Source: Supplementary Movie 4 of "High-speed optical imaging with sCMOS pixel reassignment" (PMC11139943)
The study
The authors build sHAPR, in which a bundle of 800 optical fibres rearranges a 20 × 40 image into a thin strip so that an sCMOS camera can record at its fastest row-readout rate; an algorithm then rebuilds the 2D image. They test it on targets, flowing cells, cardiomyocytes and neurons.

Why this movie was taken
To film subcellular calcium activity in a spontaneously active cardiomyocyte derived from human iPS cells, untreated, loaded with a calcium dye (Oregon Green according to the Methods; brighter when calcium rises), 100× objective. Three sequences, introduced by at least one title card: widefield fluorescence (about 30 Hz in the caption, 33 Hz on the card); sHAPR of later activity in the same cell at 9.35 kHz (about 0.11 ms per frame, coarse pixels); then a slowed comparison, sHAPR above (black-red-orange colours) and widefield below (grey). The clock printed in the last frame reads about 33 ms, at 0.006× playback. The two recordings were not simultaneous. Scale bar 10 µm.

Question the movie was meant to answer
Where and how does the calcium signal change within the cell, and what does each recording speed show of it?

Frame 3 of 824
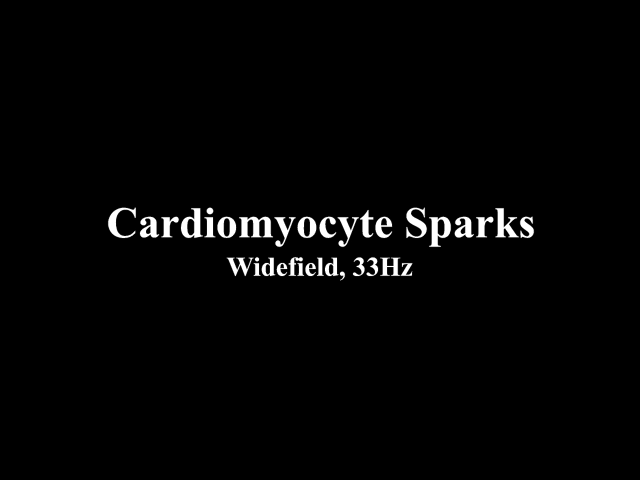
The cell to be filmed is a human iPS-derived cardiomyocyte that beats without outside pacing, and its calcium cycle is the process under study. In cardiomyocytes generally, an action potential opens L-type calcium channels, the entering calcium opens ryanodine receptors on the sarcoplasmic reticulum, and the released calcium drives the myofilaments. SERCA then pumps calcium back into the store while the sodium-calcium exchanger expels the rest. Release is built from small receptor clusters: one cluster firing alone makes a spark, known from other work to be about 2 µm wide, rising in roughly 10 ms and fading over tens of milliseconds. Many clusters firing together make a whole-cell transient, and clusters igniting their neighbours make a wave. iPS-derived cells usually have few T-tubules, so their release is often uneven in space. Oregon Green brightens as it binds calcium, so it reports free calcium, blurred somewhat by its own binding kinetics.

The cell's state cannot be judged yet, because only a title card is showing. It announces "sparks" in widefield at 33 Hz, about 30 ms per image, so a spark's rise could fall within one exposure. Whether the events are truly sparks remains to be tested by their size and spread.

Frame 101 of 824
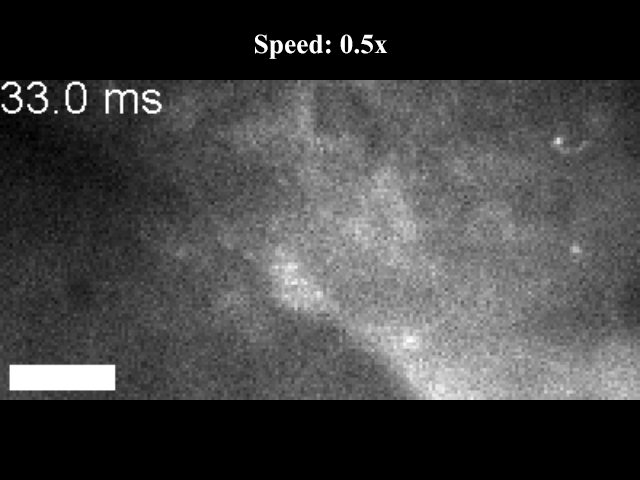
The cardiomyocyte appears for the first time, apparently between large releases, but one image cannot separate resting calcium from an event in progress. Its cytoplasm glows dimly and unevenly, ending at a sharp oblique margin that is probably the cell's edge. The brightest dye signal lies along this margin, in an elongated patch roughly 5 µm long and, farther along the same edge, a spot about 2 µm across.

The spot is about spark-sized, so a ryanodine receptor cluster could be firing there, but size alone does not show this. Oregon Green is a single-wavelength dye, so a thicker region or dye trapped in mitochondria or other organelles would also look bright. The two pinpoints deeper in the cell, about 1 µm or less, are more likely trapped dye or vesicles. The clock reads 33 ms, about one exposure into the recording, so this image serves as the reference: real release must rise above it and fade, while trapped dye should stay constant.

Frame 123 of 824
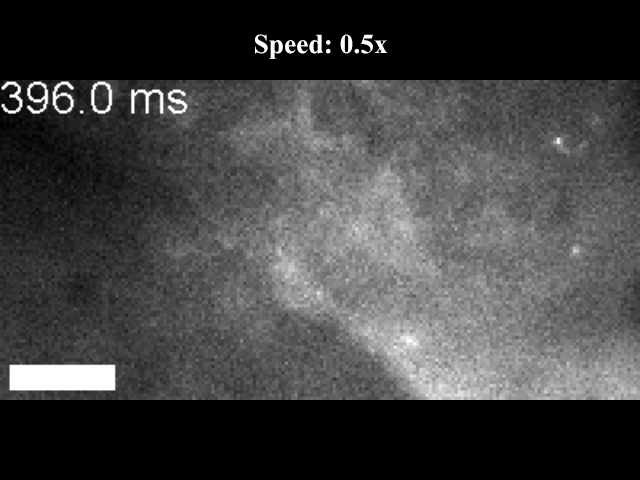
The cardiomyocyte released calcium locally at its margin, and the release grew into a short wave that died out within the cell. At 66 ms calcium was high in a band about 10 µm long and 5 µm deep; by 99 ms it covered about 22 µm of edge, and by 132–165 ms it reached about 13 µm across. Each end advanced about 6 µm in 33 ms, near 180 µm/s. Buffered diffusion alone would be slower, so ryanodine receptor clusters were probably igniting their neighbours. Calcium fell mostly by 297 ms, presumably through SERCA with help from the exchanger.

The margin was not the only active place. From 231 ms a separate region more than 30 µm away released calcium and took over 130 ms to clear. Two regions out of step argue against one action potential driving the whole field. At 363 ms a focus about 5 µm wide rose briefly inside the recovering margin zone and was gone by the next exposure. That is spark-like, though wider than the 2.3 µm average in these cells [PMC3567046], so blur or several clusters may contribute.

The patch is now dimmer than at 33 ms, so that image probably caught release already starting. The 2 µm spot and pinpoints stayed nearly constant, favouring trapped dye or local thickness.

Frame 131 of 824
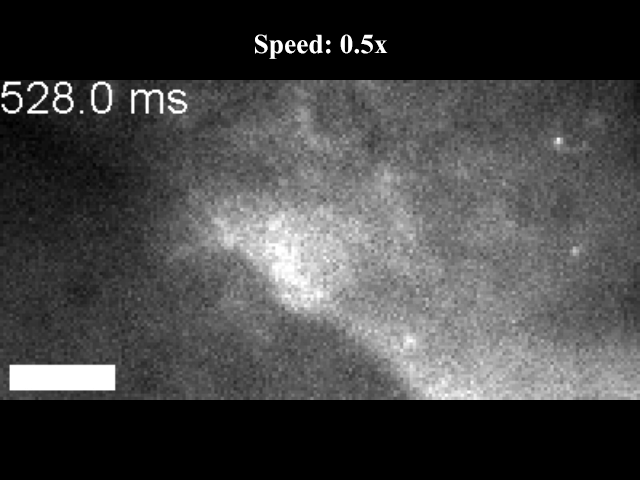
The same stretch of the cell margin released calcium again, about 0.43 s after the first event, and this time a small starting focus is visible. The zone stayed quiet through 429 ms. At 462 ms a focus 4–5 µm across, about 7 µm from the patch toward the tapering end, brightened faintly. By 495 ms it had grown to about 9 by 7 µm, and by 528 ms calcium was high along about 22 µm of margin and 10 µm across. Each end again advanced roughly 6 µm in 33 ms, near 190 µm/s, which fits ryanodine receptor clusters igniting their neighbours.

Firing twice from one area suggests an excitable hotspot, perhaps with dense or sensitive receptor clusters. In the pause, SERCA was probably refilling the local store while the receptors recovered, but two events do not establish a rhythm.

A second small site, farther along the edge and roughly 25 µm from the focus, also lit at 495 ms and was fading by 528 ms. The margin wave was then only 9 µm long, so it could not have reached that site; the second release was probably independent.

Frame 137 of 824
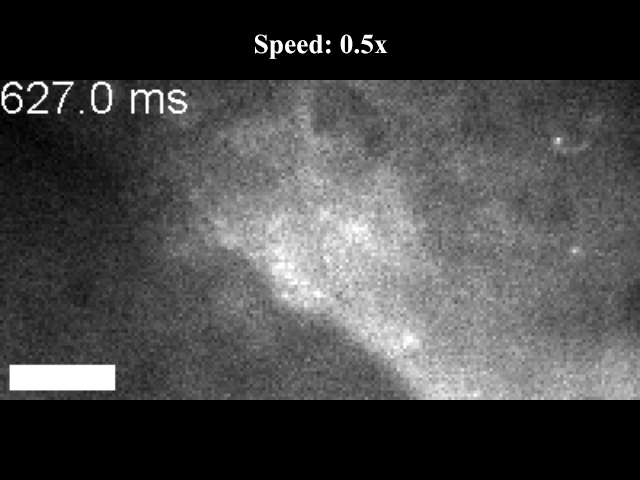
The second release followed much the same inward path as the first, then spread along the cell's edge at both ends. By 561 ms high calcium reached about 8–10 µm into the cytoplasm. By 594 ms the margin was dimming, while a focus about 7–8 µm inside was at its peak, near where the first wave ended. That focus is also bright at rest, so part of its glow is standing dye or thickness. Two stops at a similar depth suggest a structural limit, perhaps sparse receptor clusters, more than chance failure.

The inward front then stalled, but the release lengthened from about 28 to 32 µm by 594 ms, partly beyond the tapering tip. Toward the 2 µm spot it crept about 4–5 µm between 561 and 627 ms. That pace, near 70 µm/s, is slower than the ignition, so clusters there may be sparser or diffusion may contribute more. The spot itself rose only about a tenth, so it still looks more like trapped dye or thickness than a firing site.

The original patch had only partly faded by 627 ms, so calcium clears more slowly than it rose, presumably as SERCA and the exchanger work against calcium still leaving buffers.

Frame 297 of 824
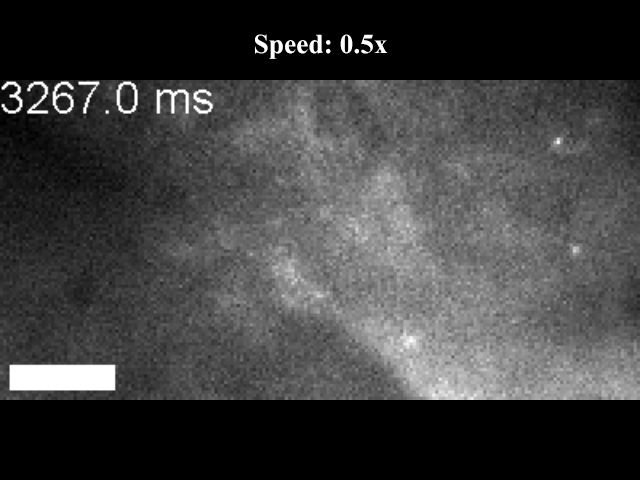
The cardiomyocyte's margin zone has fired six more times since the second event, so it is a rhythmic release site. Its eight releases begin 0.33–0.44 s apart, averaging 0.41 s. Each fills roughly the same 20–30 µm of margin, rises in about 100 ms and falls over about 200 ms more, consistent with brief ryanodine receptor release followed by slower SERCA and exchanger clearance. The latest began near 2937 ms, peaked at 3003 ms and had cleared by about 3200 ms. The rhythm could be set by store refilling and receptor recovery, or by regular membrane triggering of an unusually responsive region.

The starting point varies. At 891 ms two foci 3–5 µm across lit separately, one toward the tapering end and one at the patch, before they merged. At 1254 and 2409 ms the focus toward the tapering end fired and faded without starting a wave. These brief foci are spark-like and reuse the same places, as sparks in these cells tend to do [PMC3567046]. A wave therefore seems to need more than one focus firing, probably enough nearby clusters that have recovered.

The second site and the region over 30 µm away keep firing on their own schedules. The patch remains visible after recovery, so its glow at 33 ms was partly standing background.

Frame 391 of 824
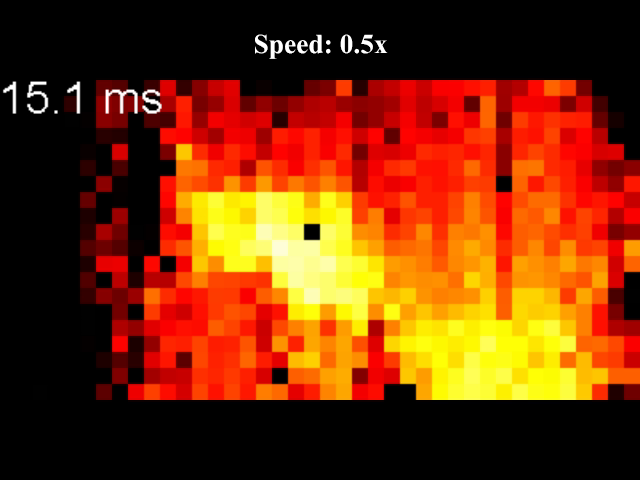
The same stretch of the cardiomyocyte's margin stands out in the later sHAPR recording, so the release zone is probably still active, but one image cannot show whether calcium is rising, falling or at rest. The strongest dye signal forms a band roughly 20 µm long, running from the tapering end through the original patch. That is close to the territory filled by the earlier releases and larger than the 5 µm resting patch, which hints at release in progress. The second bright area, in cytoplasm farther along the edge, contains the site that fired several times on its own in widefield. Its glow may therefore be calcium as well as standing dye or thickness.

Each coarse sample covers about 1.5 µm, so a 2 µm spark would fill only one or two, and the earlier 2 µm spot no longer stands apart. Isolated dark points are probably poorly transmitting fibres, not calcium-free sites. At half speed, successive movie frames are about 16 ms apart, so they skip most of the 0.11 ms samples.

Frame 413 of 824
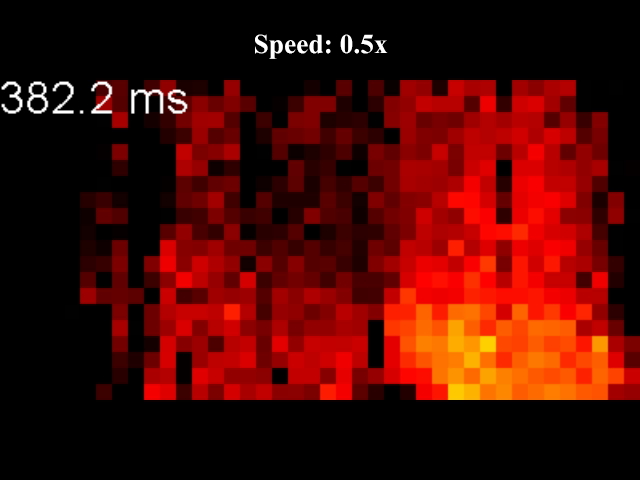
The cardiomyocyte is clearing calcium from its margin release zone, so the first sHAPR image did catch release under way. The band fades first at the tapering end, persists longest around the original patch, and is largely gone by 181 ms. This slow fall resembles the widefield recoveries and fits SERCA and exchanger removal.

A second site farther along the edge then releases calcium. A focus roughly 5–6 µm across brightens between 181 and 251 ms, while the rest of the cell dims, and subsides by 317 ms. That is wider than a single spark, so several receptor clusters probably fired together. The cytoplasm between the sites was dimming, so independent firing seems likelier than a continuing wave. The focus lies where widefield showed its own separate releases, so this site keeps its excitability across recordings.

The former release zone ends darker than neighbouring cytoplasm. Uniform photobleaching would not reverse that contrast, but bleaching or background correction could contribute to the overall dimming, so darkness alone cannot establish resting calcium.

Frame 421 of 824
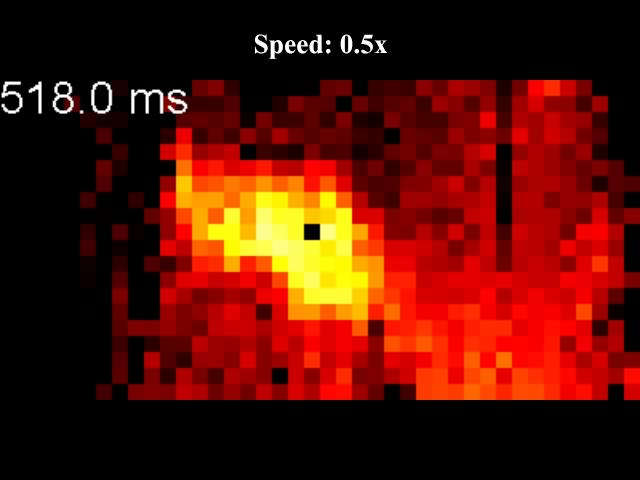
The cardiomyocyte ignites its margin release zone again, and this time the start is resolved. By 447.6 ms a focus of roughly 7 by 3 µm has lit within the zone, nearer its tapering end, probably a few ryanodine receptor clusters firing together. It lies close to the widefield starting focus. By 482.8 ms calcium is already high along about 17 µm of margin, and by 518 ms along about 21 µm on both sides of that focus. The longer advance, about 8 µm in 35 ms, implies roughly 230 µm/s or more, favouring clusters igniting their neighbours over diffusion alone, unless other foci fired independently. The zone then widens more slowly, by 2–3 µm in the next 35 ms.

The second site, still bright at 382 ms, only fades by about as much as the rest of the cell, so it shows no clear release of its own while the margin fires. The two regions are therefore out of step, against one action potential driving both.

The zone's strong recovery shows that its earlier darkness was mainly low calcium, not bleached dye. The previous release was already under way when this recording began, so the gap of just under half a second resembles the widefield rhythm and fits store refilling and receptor recovery.

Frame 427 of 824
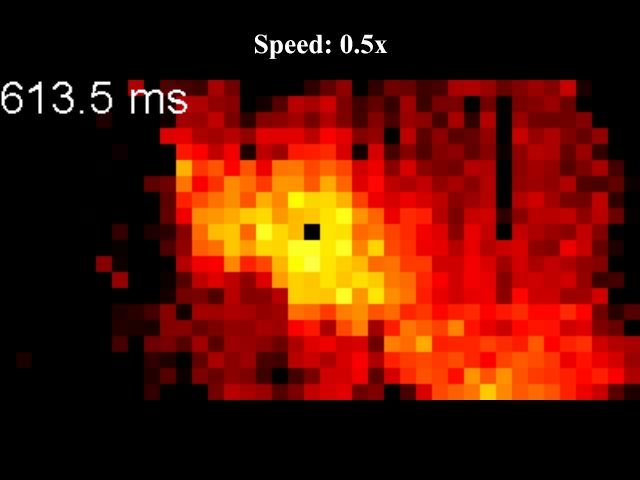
The cardiomyocyte's margin release passes its peak while calcium spreads mainly into the cell. From 518 to 613.5 ms the signal extends roughly 4–5 µm inward as a dimmer, graded fringe, but barely crosses the opposite border, probably the cell edge. The inward growth, near 75 µm/s, is somewhat fast for buffered diffusion alone, so weaker release from scattered ryanodine receptor clusters probably helps, as in the widefield waves.

From about 583 ms the zone dims, first toward its tapering end, which also faded first in the previous release. Receptors have probably largely closed, so SERCA, the exchanger and outward diffusion now exceed release. This fall is slower than the ignition.

Meanwhile the second site brightens at about 583 ms, and an elevated stretch now links the two regions. Delayed coupling along the edge is possible, but the delay has changed: the site now follows the zone's ignition by little more than 0.1 s, whereas before it fired over 0.2 s after a release already under way. In widefield it sometimes fired just before the zone. Separate oscillators therefore remain the simpler reading.

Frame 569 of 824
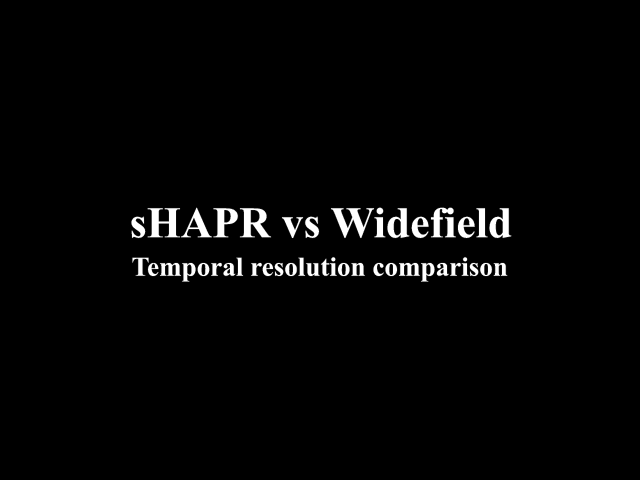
The cardiomyocyte keeps firing its margin zone rhythmically, with further full releases starting near 0.85, 1.21, 1.60, 2.12 and 2.55 s, so the hotspot stays excitable while the visible signal declines. Each starts as a focus 6–10 µm long within the zone and then fills most of its length. The last reaches its maximum by about 2.6 s and is nearly gone by 2776 ms, consistent with brief ryanodine receptor release followed by slower SERCA and exchanger removal.

One cycle fails. At 1911 ms a focus about 7 by 4 µm lights, lingers for over 100 ms without spreading, and fades. The next full release comes only at about 2.12 s, roughly 0.53 s after the previous one instead of the usual 0.35–0.42 s. A small local release may have left the store or receptors too depleted to start a wave. The second site also brightens locally near 1845 ms, just before this failure.

The loss of signal from the rest of the cell is unlikely to be calcium alone. Photobleaching under sHAPR illumination probably lowered the dye signal until only release rose above the display floor, though store depletion could also weaken release. Final darkness is therefore not a measure of resting calcium. A title card now introduces the speed comparison.

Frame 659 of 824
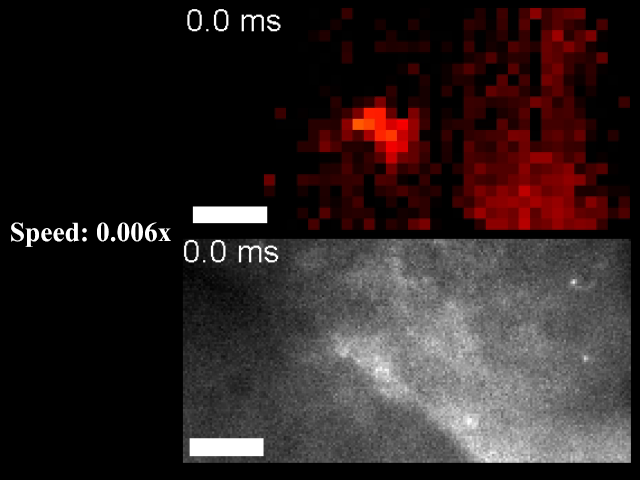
The cardiomyocyte's margin zone is probably caught early in a release, although a single image cannot prove that calcium is rising. In sHAPR, calcium-bound dye is concentrated in an oblique focus roughly 10 µm long and 3–5 µm wide, strongest toward the tapering end, while the second site glows only weakly. The pattern and brightness match the release that was starting near 1212 ms in this recording, so this is probably that event replayed. Its size again suggests several ryanodine receptor clusters together, not one spark.

The widefield recording is a separate event, the start of the fifth widefield release at 1683 ms. Calcium has risen over about 10 µm of the margin, nearer the tapering end, on top of the patch's standing glow. Because each image integrates calcium over about 30 ms, it cannot show which clusters fired first. Slowed 0.006×, successive movie frames should be about 0.2 ms apart, so sHAPR can now test whether the focus grows smoothly, jumps between sites, or only brightens in place.

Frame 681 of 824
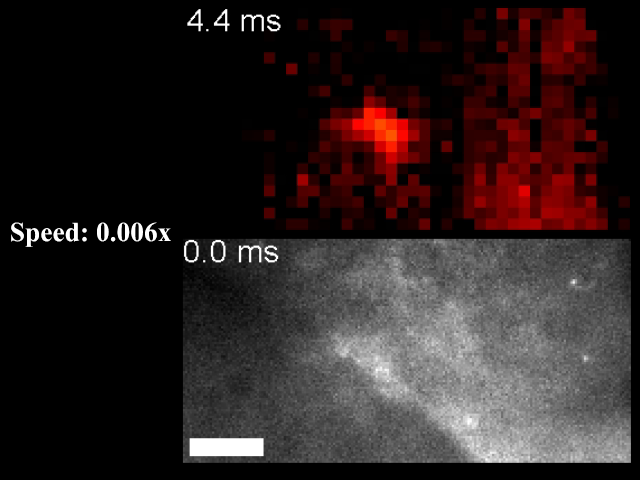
The cardiomyocyte's margin focus holds its place and roughly its strength over 4.4 ms, with no new site igniting and no clear spread. Its outline fills in by at most about one pixel, no more than the sample-to-sample flicker. At the 140 µm/s estimated earlier, a wave would advance only about 0.6 µm in this time, less than half a pixel, so a slowly spreading release remains possible. A synchronous burst from all its ryanodine receptor clusters should have brightened visibly, since sparks typically peak within about 10 ms. Release is therefore probably building gradually or nearly balanced by diffusion and removal, and my suggestion that it is early is still unproven.

The brightest signal sits mid-focus in most later samples, so its apparent bias toward the tapering end at 0 ms was probably noise. The second site stays weakly lit. The widefield image is still its first exposure, so it says nothing about change on this timescale.

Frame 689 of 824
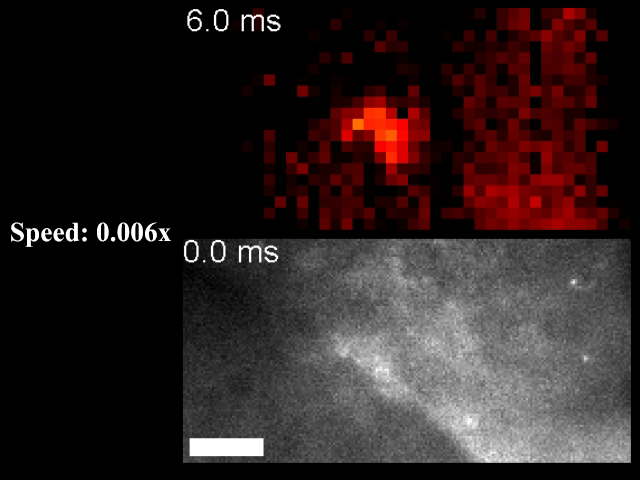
The cardiomyocyte's margin focus stays in place and brightens by roughly a tenth between 4.4 and 6.0 ms, with no new site igniting. Calcium-bound dye gains at both ends of the existing focus, where the signal was already glowing at 4.4 ms. Single points still flicker strongly, including the bright one toward the tapering end at 6.0 ms, but the gain over the whole focus exceeds that flicker. Calcium therefore seems to be rising within the existing territory.

A gain spread over the whole focus in 1.6 ms is unlikely to be a travelling front, because a wave at the 140–230 µm/s seen earlier would advance less than 0.4 µm, and diffusion would probably carry calcium less than 1 µm. Ryanodine receptor clusters already active there, slowly raising calcium locally, would fit better.

The second site remains weakly lit with no clear trend, and widefield has not yet delivered its next exposure.

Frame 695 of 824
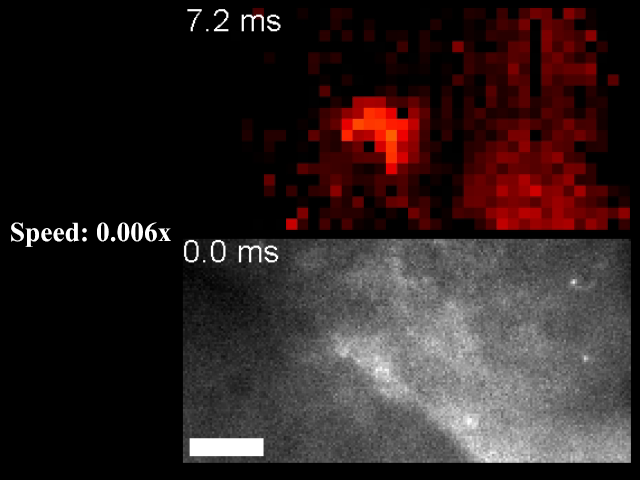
The cardiomyocyte's margin focus neither ignites nor collapses between 6.0 and 7.2 ms, but its total signal creeps up by about another twentieth, so ryanodine receptor release there looks slowly building. The gain is in the existing focus, including the end away from the tapering tip; the outline hardly changes. Local clusters are probably adding calcium there, since diffusion in 1.2 ms would carry it less than half a micrometre.

The brightest point toward the tapering end fades mainly between 6.4 and 6.8 ms. Oregon Green probably needs several milliseconds to release its calcium, so that drop is more likely detection noise than a cluster closing. It does not change the slow rise of the focus as a whole.

The second site shows no change beyond flicker, so coupling between the regions remains untested. Widefield is still on its first exposure.

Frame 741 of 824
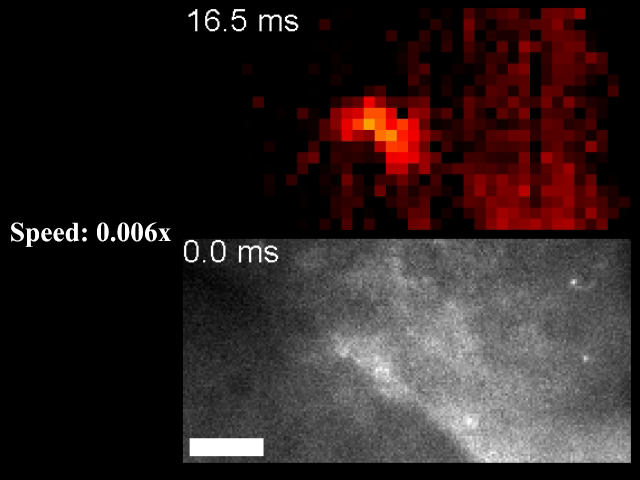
The cardiomyocyte's release now begins to leave the focus, toward the end away from the tapering tip. Between 7.2 and 16.5 ms calcium-bound dye brightens along the central ridge by about a tenth, but the half beyond it gains more, and the rim just outside that half doubles its signal. Places about 1.5 µm farther out turn on some 6–12 ms after those inside them, a pace near 150 µm/s. That agrees with the wave speeds seen earlier, so ryanodine receptor clusters are probably igniting their neighbours, although staggered independent opening in the same order would look similar.

The tapering tip and the inward border stay flat over the same time. Front growth is therefore uneven, as if receptor clusters were easier to recruit on one side, while those inside the focus keep adding calcium.

The second site does not follow and slightly dims, which argues against brighter illumination or a whole-cell trigger. Widefield, a separate event, is still on its first exposure.

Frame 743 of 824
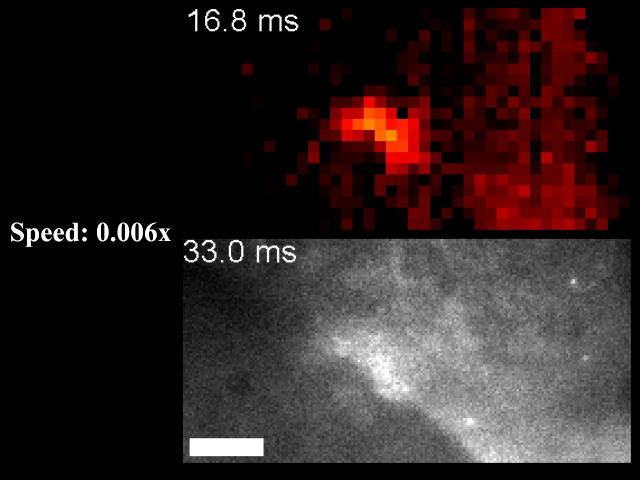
The cardiomyocyte's margin zone strengthens and widens its release in the widefield event, which confirms that the first exposure there caught release early. By the 33 ms exposure, the raised stretch has grown from about 10 to 20 µm of margin and from 6 to 9 µm across. The 2 µm spot barely changes, so a general brightening is unlikely. This is the step from 1683 to 1716 ms in the fifth widefield release. Each end advanced about 5 µm, near 150 µm/s, which fits clusters igniting one another. Staggered firing in place, with diffusion supplying the fringe, cannot be separated from this by two exposures.

The sHAPR focus does not visibly change between 16.5 and 16.8 ms, as expected for so short a time. Because the panels show separate events and their clocks disagree, the widefield jump does not mark a sudden ignition in sHAPR.

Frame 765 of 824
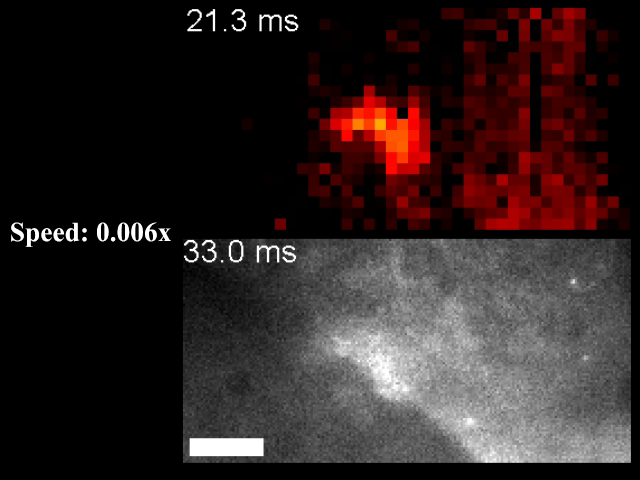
The cardiomyocyte's release keeps growing outward from the margin focus, now on several sides. Between 16.8 and 21.3 ms calcium-bound dye strengthens in the half away from the tapering tip and on its inward side. The tapering end, flat until now, begins to rise: signal there gains about a third, and places about 3 µm beyond the original focus become active within a few milliseconds. The brightly lit territory grows by more than a quarter.

The tapering end thus starts roughly 17 ms later than the centre, while the centre never stops gaining. Such a delayed start fits ryanodine receptor clusters recruiting their neighbours better than uniform accumulation of calcium on the dye. The front is slow and uneven, however, so recruitment probably waits on local differences in cluster density or recovery. Diffusion in 4.5 ms would probably carry calcium less than 1 µm.

The second site shows no trend, which again favours local release over a cell-wide trigger. Widefield still holds one exposure and adds nothing about this growth.

